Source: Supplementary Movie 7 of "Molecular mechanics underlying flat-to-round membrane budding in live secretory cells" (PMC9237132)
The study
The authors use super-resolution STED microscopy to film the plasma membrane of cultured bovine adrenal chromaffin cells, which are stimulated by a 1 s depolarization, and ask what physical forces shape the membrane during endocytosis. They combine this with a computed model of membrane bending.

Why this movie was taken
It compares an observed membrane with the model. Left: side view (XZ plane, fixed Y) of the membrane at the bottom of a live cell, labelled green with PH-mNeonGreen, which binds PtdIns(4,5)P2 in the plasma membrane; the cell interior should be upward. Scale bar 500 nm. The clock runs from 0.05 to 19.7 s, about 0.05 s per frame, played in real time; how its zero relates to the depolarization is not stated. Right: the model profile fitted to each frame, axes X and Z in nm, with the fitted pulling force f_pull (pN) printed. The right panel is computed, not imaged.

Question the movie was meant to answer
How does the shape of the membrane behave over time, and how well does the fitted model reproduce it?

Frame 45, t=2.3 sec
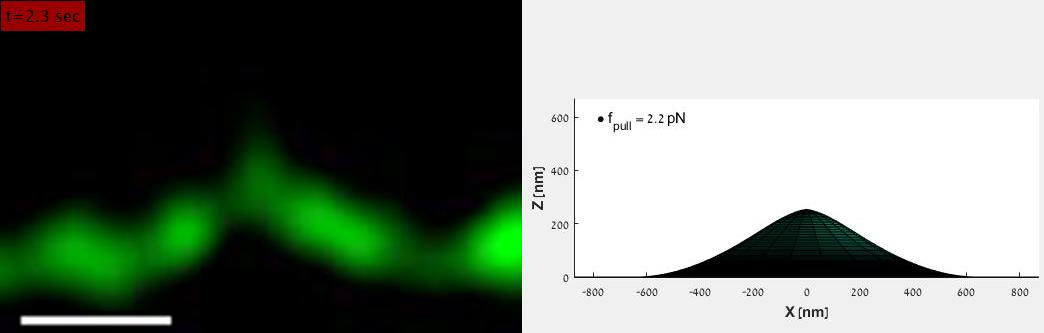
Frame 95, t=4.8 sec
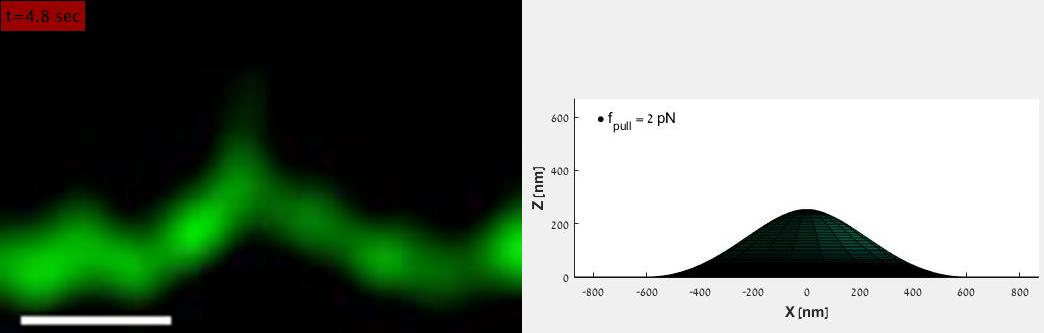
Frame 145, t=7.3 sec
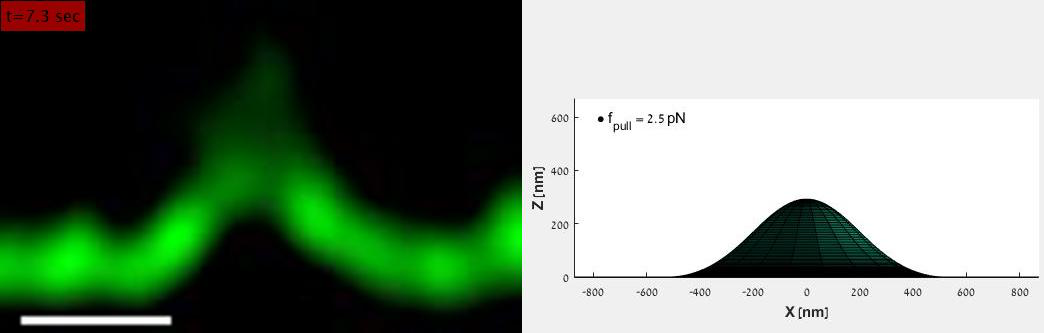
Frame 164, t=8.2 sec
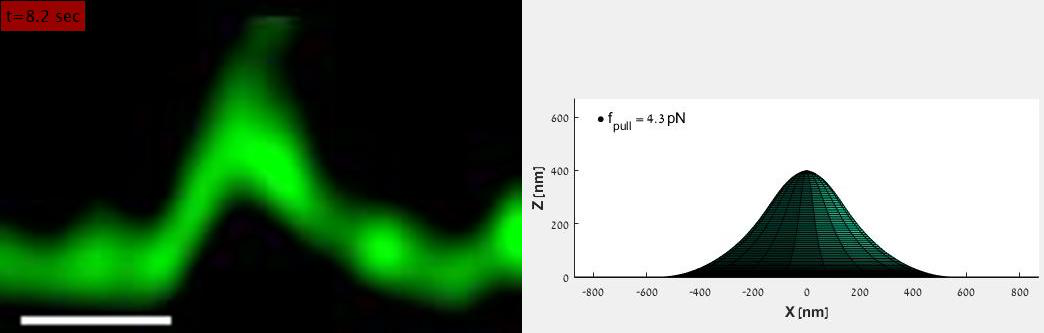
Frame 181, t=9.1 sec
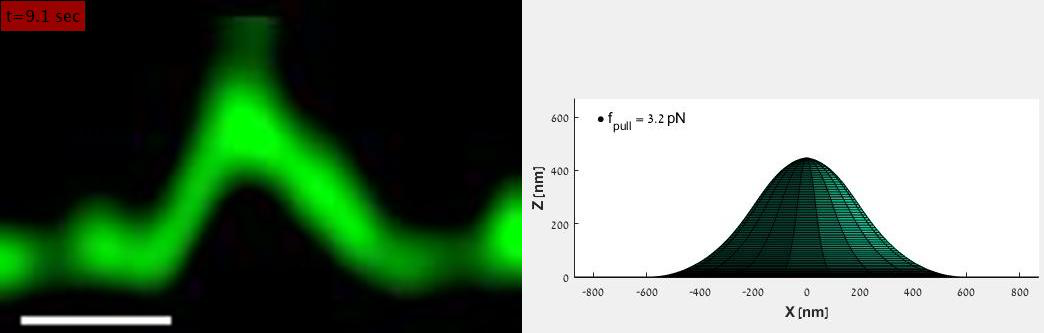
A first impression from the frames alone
A flickering, swaying spike precedes deepening and settles on the apex as the pit becomes steep. Seen: a faint spike appears at 1.7 s over a shallow dome. It stands on one shoulder with a swollen tip at 4.5 s, leans one way at 5.7 s and the other way at 6.2 and 6.8 s, then leans back at 7.3 s. From about 8.2 s it stays on the apex as a stem reaching the edge of the imaged region, while the pit goes from about 300 to over 400 nm. Inference: the early spike may be a slack or freely pivoting tether, and the later one a tether pulled taut once its far end is held (a clutch engaging). Loss of sway would then mark the moment load reaches the membrane. Actin-attached spikes are already reported in these cells; the new part is the sway-to-fixed transition and its timing. Sampling by a single plane could mimic it.

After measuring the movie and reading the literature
Pit tip wanders early, steadies while deepening
In the one pit filmed, a faint membrane spike flickers and wanders sideways before the pit steepens and the tip is steadier afterwards, but the steadying comes during the deepening rather than before it, and nothing here shows a loose tether being pulled tight.

The mechanism, a tether pulled taut, could not be tested: no actin, tension or third dimension is recorded. Its predicted timing came out against it in the one pit available.

A small pit forms on the underside of a chromaffin cell. The first reader saw a faint spike sway above it, then become fixed as the pit steepened.

The spike is real. Signal appears above the pit while the same height elsewhere is empty. A stalk about half a micrometre long appears at frame 90 and fades within seven frames. Its lean changes sign by about 20 degrees, though the lean reported at 6.8 s is not there. Sideways scatter falls from about 75 nm to 12-14 nm relative to the pit apex.

Much of this could be dim signal. Brightness rises about thirty-fold and the movie behaves as a four-frame running average. I therefore simulated a motionless object at matched brightness. The widest version was not rejected for frames 101-163 (p = 0.10-0.19). But it predicts only a 1.5-1.6-fold fall into frames 164-200, against 2.7 observed (p = 0.02-0.03), and the early spike exceeds every version. This went against my first reading, so I no longer call the change merely an artefact. These tests were not corrected for multiple comparisons.

What settles is less clear. At matched brightness, scatter in the image falls from 44 to 19 nm, yet scatter relative to the pit apex is 28 nm in both periods. The tip as a whole wanders less; pivoting of a spike on the pit is not shown to stop. The object also changes: the cone wall climbs into the measured band and is later cut by the image edge, so the late 'stem' is largely the cone tip.

Timing is against a tether engaging first. Height rises from 247 to 318 nm between 5.5 and 7.5 s with scatter still near 40 nm; scatter drops at 8-8.5 s.

None of three other movies repeats it, though each stays shallow, starts late or leaves the frame. Lateral drift of tens of nanometres is not excluded.

The paper already reports transient spikes at the growing tip in 38 of 79 events, with attached actin and a fixed-plane caveat, and shows them in Fig. 1c and Supplementary Fig. 2. I found no angle or settling there or in the related papers searched. Filopodia and pulled tethers sweep and rotate (PMC8960877), at larger scale.

Verdict: known spike; a real but modest steadying in one pit, most simply the cone tip replacing a wandering spike; cause unproven.

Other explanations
1. Tether pulled taut under load (clutch), ~0.12. For: early wander exceeds noise. Against: scatter falls after deepening began; no fall relative to the pit apex at matched brightness; fitted force is derived from shape, so is not an independent load; no actin channel.
2. Whole pit tip simply becomes laterally stiffer or more centred as it steepens, with no tether, ~0.15. For: spike and apex wander together at matched brightness (image-frame 44 versus apex-relative 28 nm). Not tested on other pits.
3. Fixed object seen with too few photons, ~0.1. For: checks did not reject the widest null at f101-163. Against: a check.
4. Lateral drift, ~0.03. Not excluded: the right-edge landmark moved 482-494 px over f1-240 in 30-frame means and the measure failed after that (window limit); too coarse to rule out tens of nm.

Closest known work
Nearest: PMC9237132 (source, opened): same transient spikes, actin link, Y-plane caveat. Left as new: only the fall in sideways scatter during deepening, in one pit.
PMC10761761 (review from the field, opened): spike at growing tip attached to actin, ~3 pN pull; no sway.
PMC8960877 (opened): filopodia and bead-pulled tethers rotate, sweep and buckle through actin twist; outward, micrometre scale, minutes.
PMC9576739 (abstract only): disputes 'apical pulling' by actin at clathrin structures.
PMC11166961 (abstract only): same cells, clathrin and pore constriction.

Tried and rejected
Pure low-photon explanation: my first conclusion, weakened by a check. Static Poisson object from each window's own mean: not decisive, since that mean contains any sway; it showed burstier flicker than static noise (detected 84% versus 99%, 55% versus 88%). Single-frame-event idea: runs last 1 to over 20 frames, rejected. Autocorrelation at lags 5-6: positive (0.23, 0.15) but within null bounds. Power: injected +/-30 nm sway found 20-23% of the time, +/-60 nm 48-86%, +/-90 nm 81-96%. Failed runs: part of a check (negative rate), redone in checks. Limits: quanta are effective units after deconvolution and display; a check's template came from 6 unclipped frames; assumed object widths drive the nulls; several windows and widths were tested without correction.

